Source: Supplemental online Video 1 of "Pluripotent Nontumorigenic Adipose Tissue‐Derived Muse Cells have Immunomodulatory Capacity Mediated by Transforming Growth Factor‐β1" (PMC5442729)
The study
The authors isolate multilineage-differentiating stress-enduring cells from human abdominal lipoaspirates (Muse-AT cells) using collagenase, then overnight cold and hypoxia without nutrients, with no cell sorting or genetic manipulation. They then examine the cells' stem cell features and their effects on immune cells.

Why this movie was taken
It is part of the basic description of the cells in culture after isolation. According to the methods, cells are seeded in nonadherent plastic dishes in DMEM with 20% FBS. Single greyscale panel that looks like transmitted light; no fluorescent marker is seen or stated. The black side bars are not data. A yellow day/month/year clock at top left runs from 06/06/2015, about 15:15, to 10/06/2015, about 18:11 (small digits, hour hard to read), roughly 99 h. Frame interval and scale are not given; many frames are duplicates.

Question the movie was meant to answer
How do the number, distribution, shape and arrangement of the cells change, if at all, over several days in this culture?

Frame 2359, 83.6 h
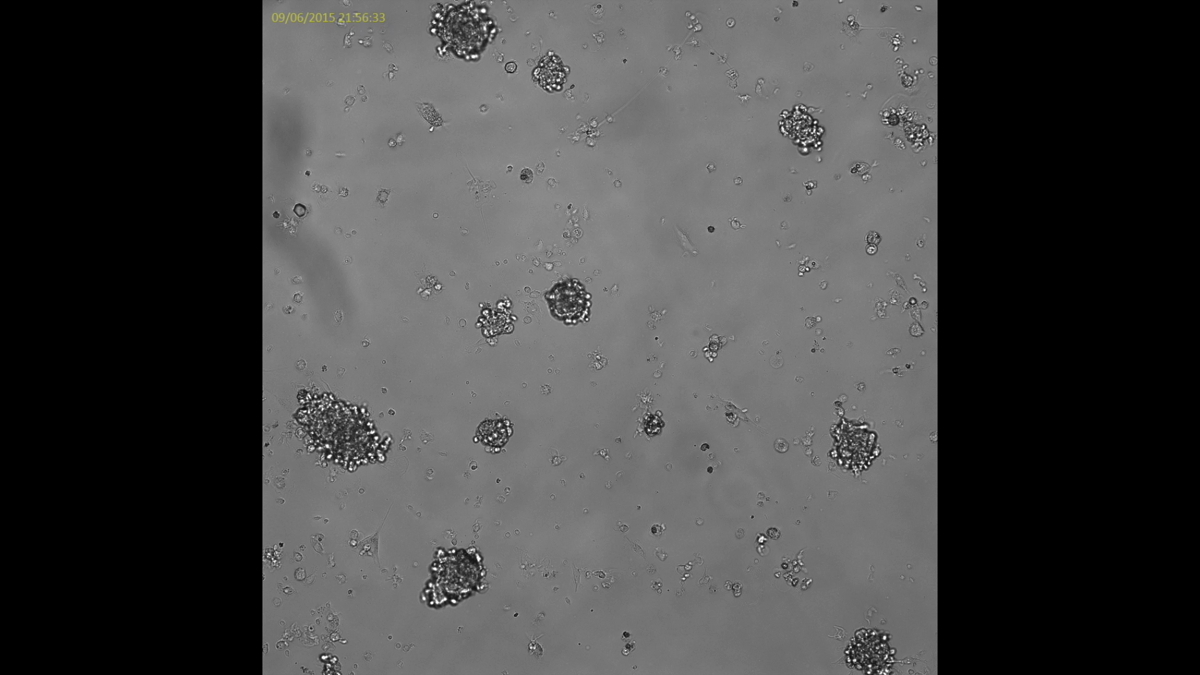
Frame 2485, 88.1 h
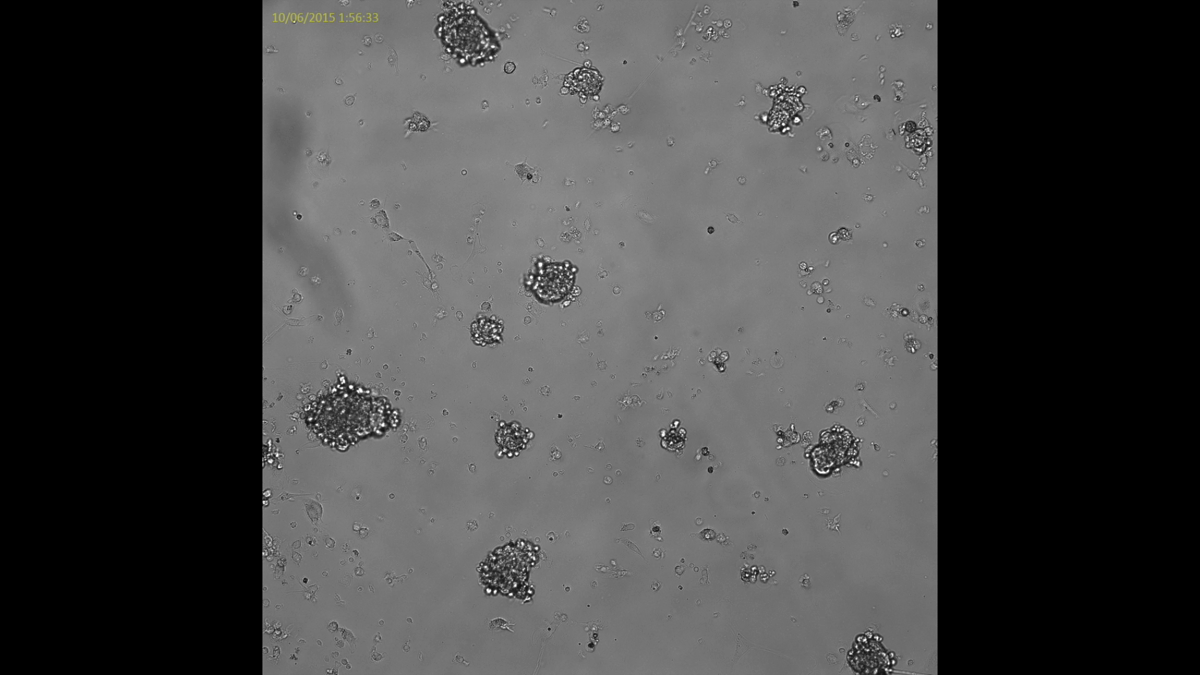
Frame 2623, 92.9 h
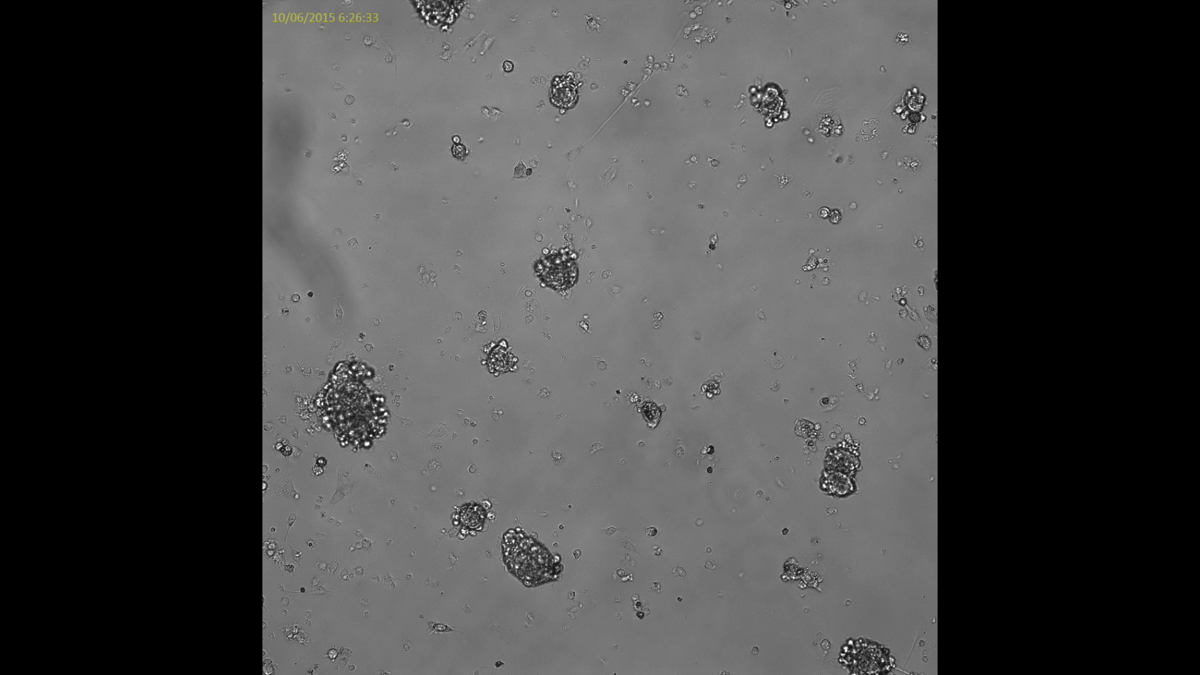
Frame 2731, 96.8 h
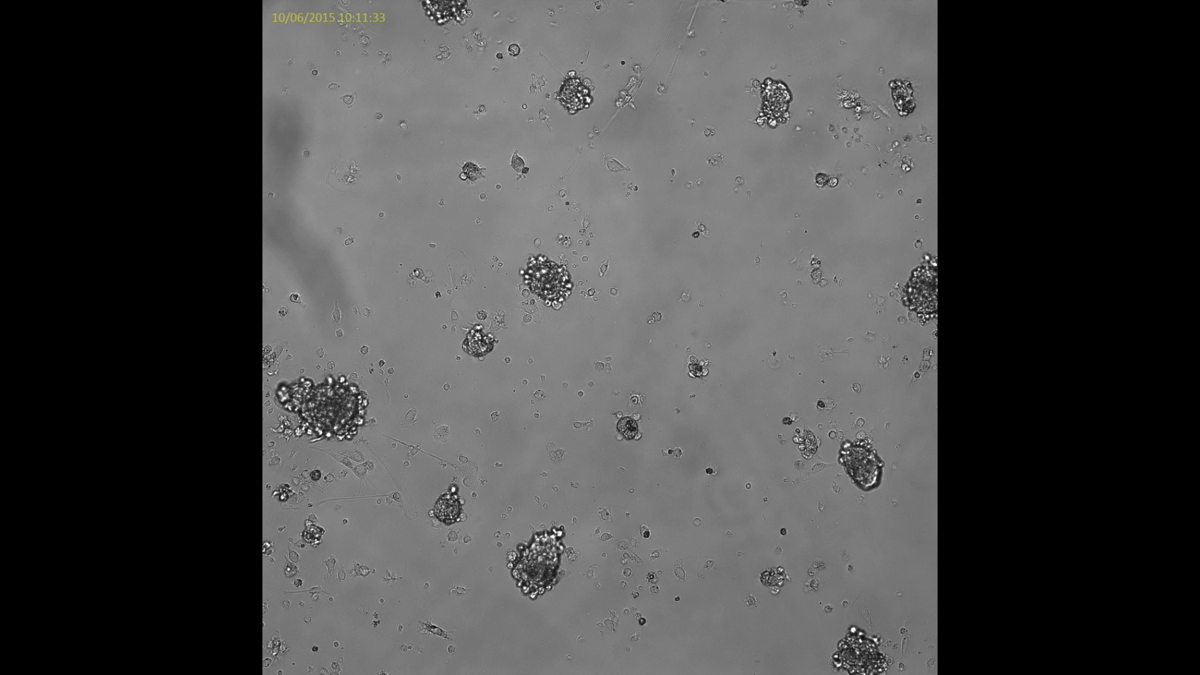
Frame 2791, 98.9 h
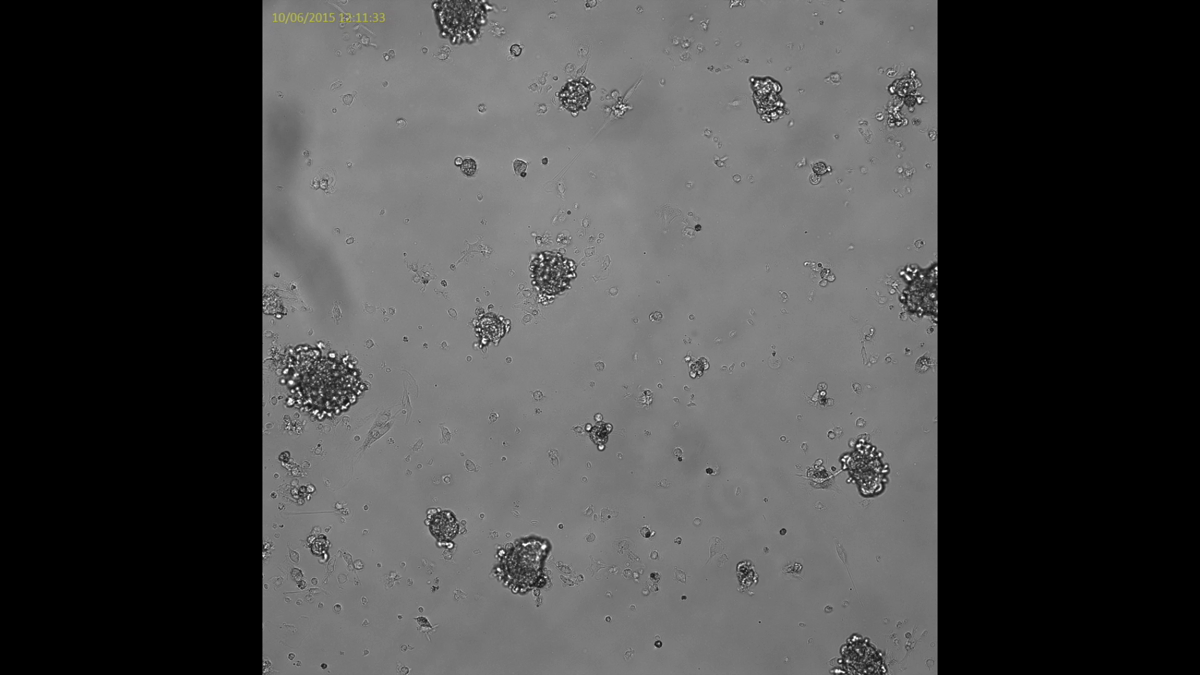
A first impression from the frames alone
The largest aggregate's lobe appears to sweep about half a turn in one direction before it is absorbed. Seen in frames: at label 87.6-88.1 h the lobe projects to the right of the body. It is at upper right at 90.4 h, at the top at 92.9-93.2 h, at upper left at 96.1 h and on the left at 96.8 h, and it is drawn in by 98.9 h. My notes recorded these as separate swings. Put together, they are a steady anticlockwise sweep (as displayed) of roughly 180 degrees in about 9 labelled hours. Established knowledge: coherent rotation is described for some multicellular spheres and acini. Inference: a loose, primary fat-derived aggregate could rotate as a unit, driven by coordinated surface cells or by uneven traction from the spindle cells beneath it. Alternatively, the lobe could be drawn in and re-extruded at successive positions, or travel round a static core.

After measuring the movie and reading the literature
A fat-cell cluster turns bodily, then turns back
In one movie, the largest cluster of fat-derived cells turned largely as one body, about 145 degrees clockwise in five hours and then about 170 degrees anticlockwise in seven with a pause, carrying the lobe that had seemed to sweep around it.

First, what is missing. The result rests on one aggregate in one movie, the cause of the turning cannot be tested here, and one test of the core came out weak.

The first reader saw a lobe on the largest aggregate move from right, over the top, to the left, and asked whether the body turns or the lobe travels. With duplicates removed there is one image every 15 minutes, and the on-screen clock shows the movie lasts 92.9 h, so the supplied labels run about 6 h too high at the end. The lobe swings anticlockwise by about 168 degrees between frames 2526 and 2731, in 6.75 h, with a stall and slip back of about 20 degrees, and is then absorbed.

The stills hid the preceding half. Between frames 2361 and 2511 the same lobe was carried clockwise by about 145 degrees in 5 h, and a tail on the opposite side moved with it (16 images, r = 0.98; visible). Interior texture, measured without the outline, turns in the lobe's sense in 40 of 45 steps across four phases, including the slip back. The rim agrees in 12 of 12 steps of the first anticlockwise burst and 12 of 17 in the clockwise phase. Step sizes agree only roughly, and the core fitted the lobe's step better than no turn in 17 of 25 large steps (p = 0.19), but better than the mirror turn in 20 of 25. I conclude that the body turns, without claiming that it is strictly rigid.

The surrounding debris does not circle: its best match is 0 to 2 degrees per image, where an added 8 degrees was recovered. A small bias of 0.5 degrees in the lobe's sense exists in one burst, over ten times too small, and attached debris would not report slow flow. Other aggregates do not share the sense. Rim steps are persistent and exceed thermal turning at the estimated size, though a whole-track shuffle gave p = 0.13.

Cause is inference. Spindle cells and thin processes touch the aggregate, so uneven traction is plausible, but turning does not follow movement of the centre. Crawling surface cells fit as well. The reversal argues against a persistent one-way spin.

The paper cites the movie only for cluster formation; Figures 1, 2, 3 and 5 and the supplement show no dynamics. The nearest opened paper, PMC13248798, describes aggregates that translate and rotate by cell crawling. What is left as new is one case in a primary fat-derived cluster, with a reversal.

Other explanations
1. Lobe travels round a static core: against, core turns in the lobe's sense in 40 of 45 steps, and mirror turns fit worse in 20 of 25. For: lobe step beats zero turn in only 17 of 25 (p = 0.19). About 4%.
2. Lobe withdrawn and re-extruded at successive places: against, it keeps its form over consecutive 15 min images, and lobe and tail stay 139-190 deg apart. About 2%.
3. Medium flow or stage movement: against, debris outside the aggregate (radius under 110 px) best matches a turn of 0, +2, -2 and 0 deg per step in the four phases, while an added +8 deg was recovered as +8 in all four; mean debris turn is 0.08, 0.53, 0.00 and 0.47 deg per step, against roughly 7 to 12 for the lobe in its bursts. For: the debris bias in 2526-2626 has the same sign as the lobe (0.53, s.e.m. 0.17), though over ten times smaller, and much of the debris may be attached and blind to slow flow. Two cruder versions failed their own controls and are not used: a ring correlation and nearest-neighbour linking. Other aggregates are mixed or opposite in the same windows. About 4%.
4. Random turning: against, lag-1 correlation and run length, thermal estimate. For: whole-track sign-shuffle p = 0.13, and the tested window was chosen after seeing the data. Biological random tumbling with hours of memory fits the data and is not separated from a directed drive. About 10% for uncorrelated random turning.
5. Persistent one-way spin: against, reversal and stall.
6. Duplicate or spliced frames: duplicates removed and the clock runs on.

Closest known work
PMC13248798 (opened, passages), nearest. Same: fibroblast-microgel aggregates on a substrate translate and rotate, shown by the changing angle of a line between two constituents; translation is attributed to substrate-attached cells and rotation to cells attached only to the aggregate, with localized oscillatory rotation mentioned. Different: gelatin microgels. Left as new: the case of a primary fat-derived cluster without added microgels, with a measured reversal of sense while a joined lobe is carried and absorbed.
PMC10039078 (opened, passages). Same: coherent persistent global rotation of spheroids. Different: labelled nuclei tracked in 3D in an extracellular environment; no two-way swing in the passages read.
PMC3673968 (opened, word search): earlier adipose Muse paper; no rotation or movie passage returned.
Not opened, abstract openings only: PMC10259515 (hair-cell pairs rotate up to 180 deg), PMC9943890 (rotation of flat epithelial colonies), PMC7387529 (spheroid fusion).

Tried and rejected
First mask too loose, replaced. Texture registration before about frame 2296 was near the null level and is not used. Whole-track sign-shuffle not significant for the large aggregate (p = 0.13); 1 of 5 tracks reached p = 0.04, so nothing is claimed for other aggregates. Turning unrelated to centre movement. Lobe step against zero turn in the core: not significant, 17 of 25, p = 0.19. Ring correlation at 48-62 px failed its +8 deg control in frames 2361-2511 (4 of 20) and includes the aggregate's own lobes (its sum of -146 there follows them), so it was dropped. Nearest-neighbour debris linking recovered only 1.3-1.9 deg of an added 7 and is biased to zero; the trial-angle count passed its control and is the one used. A background-shift attempt failed on an argument and was rerun; its single estimates are noisy. Window 2296-2791 was chosen after seeing the data.

